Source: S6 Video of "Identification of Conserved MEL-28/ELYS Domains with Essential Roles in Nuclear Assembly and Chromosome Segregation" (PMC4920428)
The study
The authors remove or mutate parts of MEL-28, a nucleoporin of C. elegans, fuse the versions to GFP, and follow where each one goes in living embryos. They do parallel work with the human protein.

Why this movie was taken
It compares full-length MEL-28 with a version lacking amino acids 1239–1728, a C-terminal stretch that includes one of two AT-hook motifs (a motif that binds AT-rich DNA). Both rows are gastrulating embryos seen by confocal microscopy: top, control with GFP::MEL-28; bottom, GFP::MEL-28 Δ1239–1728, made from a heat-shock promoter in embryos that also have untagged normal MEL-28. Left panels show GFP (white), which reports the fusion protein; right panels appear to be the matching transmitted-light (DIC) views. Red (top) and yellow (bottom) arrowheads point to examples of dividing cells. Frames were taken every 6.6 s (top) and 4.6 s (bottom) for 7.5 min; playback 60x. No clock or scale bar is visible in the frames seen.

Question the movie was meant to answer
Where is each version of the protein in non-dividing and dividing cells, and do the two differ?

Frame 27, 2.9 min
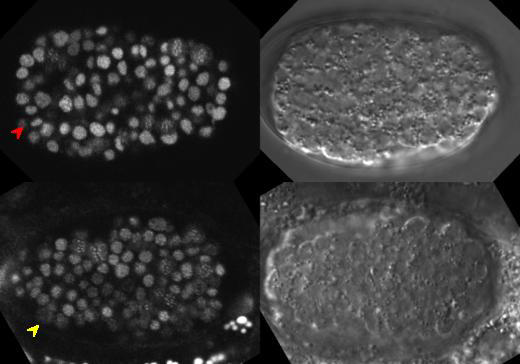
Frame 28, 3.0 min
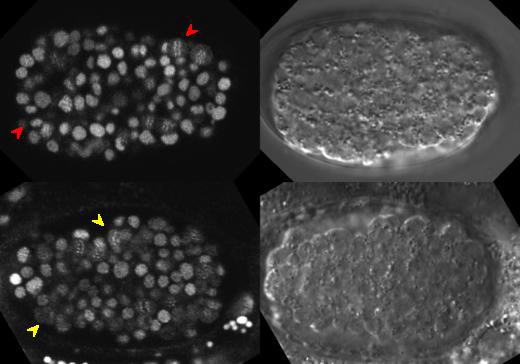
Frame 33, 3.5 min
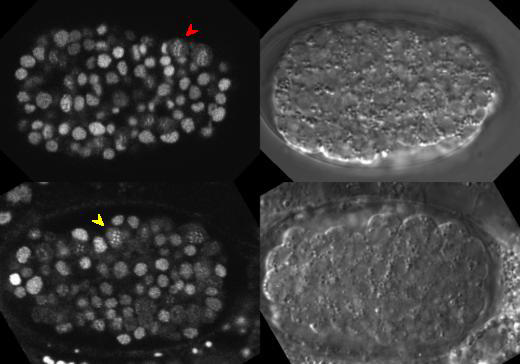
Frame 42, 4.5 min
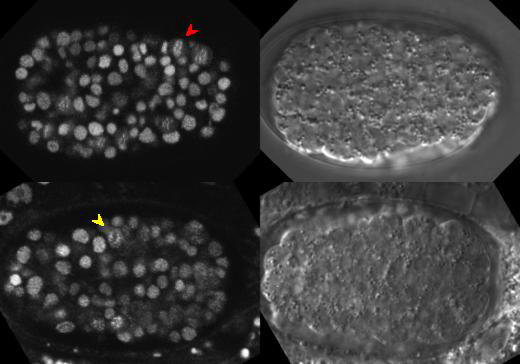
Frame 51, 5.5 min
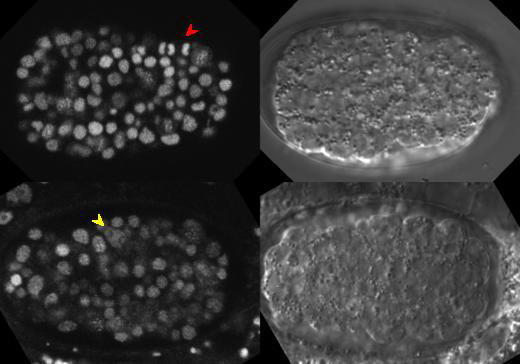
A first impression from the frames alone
Truncated MEL-28 stays on the chromosome rows into early anaphase, then leaves. Seen: the two dotted rows move to nearly twice their spacing by 4.5 min, persist as facing arcs to about 4.9 min, and become an even patch by about 5.1 min. Two other cells follow the same order. Inference: the kinetochore-bound pool is not lost at anaphase onset but some tens of seconds later. Full-length protein probably passes through the same release, hidden by chromatin loading that needs residues 1239-1728. The truncation may therefore expose a normally masked kinetochore-release step. Alternatives are competition from untagged MEL-28 or rows tilting out of the section.

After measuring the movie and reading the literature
Truncated pore protein drops off chromosomes during anaphase
In three of three dividing cells followed, a shortened worm nuclear pore protein stays in two rows as the chromosomes begin to separate and then spreads into the cell within about a minute, whereas the full-length protein in a control cell gets brighter on the chromosomes.

No chromosome or kinetochore marker and no bleaching experiment exists in these movies, so the mechanism is untested. What can be counted is this. In three of three truncation cells followed, all in one embryo, MEL-28 lacking residues 1239-1728 stays in two rows as they begin to part and then disperses. In the best cell the rows go from 4-5 px to 9.5 px apart (frames 36-44) and are gone at frame 47. Cell GFP, corrected for embryo-wide bleaching, is nearly steady while its unevenness halves, as expected for release into the cytoplasm and not for tilting out of the slice. The other two cells, judged from montages and contrast, follow the same order. One measured control cell does the opposite: its chromosome signal climbs as sisters separate.

Not everything fits neatly. Some brightness is lost before clear widening, so the start could lie close to anaphase onset. Conservation of GFP is approximate, down about 12% in one cell.

Other movies widen and correct the reading. In S10, 1-1629 loses most of its signal on separating chromosomes, in one heterozygote and in one embryo without full-length MEL-28, so competition is not required for that construct; it is untested for the present one. S5, lacking only the last 40 residues, loses most signal in two divisions. Both keep part or all of 1239-1728, so the reader's dependence on that stretch is too narrow. In S7 the N-terminal half fades slowly from clear arcs, which argues against a prompt release in every such fragment. Full-length S9 holds its total through the first division while its peak declines, and dims in the second.

The best explanation is a handover from an N-terminal kinetochore attachment to C-terminal chromatin binding. An alternative, that an intact C terminus simply prevents release, fits the same data.

In what I opened (Figs 2, 5, 6, S4 and text passages), the paper describes anaphase for full-length protein and shows truncations only in interphase and metaphase; Fig 8 and S3 Fig were not opened. The related Nup107-160 complex is known to stay at kinetochores until anaphase. Two likely key papers could not be opened. This is a new case of a known kind. The decisive test is bleaching full-length MEL-28 in metaphase and early anaphase beside Delta1239-1728 and 1-1744 with marked chromosomes and kinetochores.

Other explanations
1. Rows tilt or leave the section: against, normalised cell GFP nearly steady while contrast falls in 3 of 3 cells, and no focus jump at f36-48; the decisive histone test is missing; 0.1.
2. Bleaching: against, it scales mean and contrast together; 0.02.
3. Competition from untagged MEL-28: against as a general cause, 1 of 1 homozygous mel-28 embryo with 1-1629 loses signal; untested for Delta1239-1728, which was filmed only with normal MEL-28 present; the heterozygote loses signal sooner, so competition may contribute; 0.15 as main cause in S6.
4. Loss starts at or before anaphase onset: for, brightness slips from 152 to 139 before clear widening, and in the second (abnormal) division of the S10 homozygote signal fades without clean segregation; against, most of the fall follows widening; 0.25.
5. Only altered proteins lose the kinetochore because the C terminus stabilises it there; full-length never lets go: fits the same movies; 0.35.
6. Heat-shock over-expression: against as a general cause, since constitutive 1-1629 and 1-1744 behave alike; 0.05.

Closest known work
Nearest opened: PMC4920428, same constructs and the anaphase chromatin association of full-length MEL-28; it maps chromatin binding to 1239-1601. Left as new: that the truncations lose chromosome signal in anaphase and the order of events.
PMC4695854 (opened): review, Nup107-160 goes to kinetochores "where it remains until anaphase"; same kind of release, but complex level, no MEL-28 truncation.
PMC10355831 (opened): GFP::MEL-28 and NPP-5 reach kinetochores early in prophase; most MEL-28 phosphosites lie in the chromatin-binding region; passages read do not cover anaphase release.
PMC7289584 (opened): review; ELYS-chromatin binding concentrates new pores.
PMC11094025 (abstract only): phosphorylated ELYS and VAPB at decondensing chromosomes.
PMC5094371 and PMC2150808: tried, not in the open collection; either could already describe anaphase release.

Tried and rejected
Automatic spacing after f45: peaks fall into noise. First control crop missed the marked cell; redone. S8 fragments show no kinetochore rows. S7 bottom: 24.4k (f9) to 6.0k (f19), but 1-956_l2m keeps clear arcs for most of anaphase, then a ring; it speaks against prompt release of every fragment lacking the C terminus, and one sister leaves the box after about f17. S9 second division: 23-24k before separation, 10-22k after, peak 123 to 74-84, so full-length dims there too; focus or bleaching not separated. S5 has isolated focus dips (f109, f141) and 1-1744 never recovers fully in the window measured. S10 sums use a noise threshold, which exaggerates loss of faint signal.

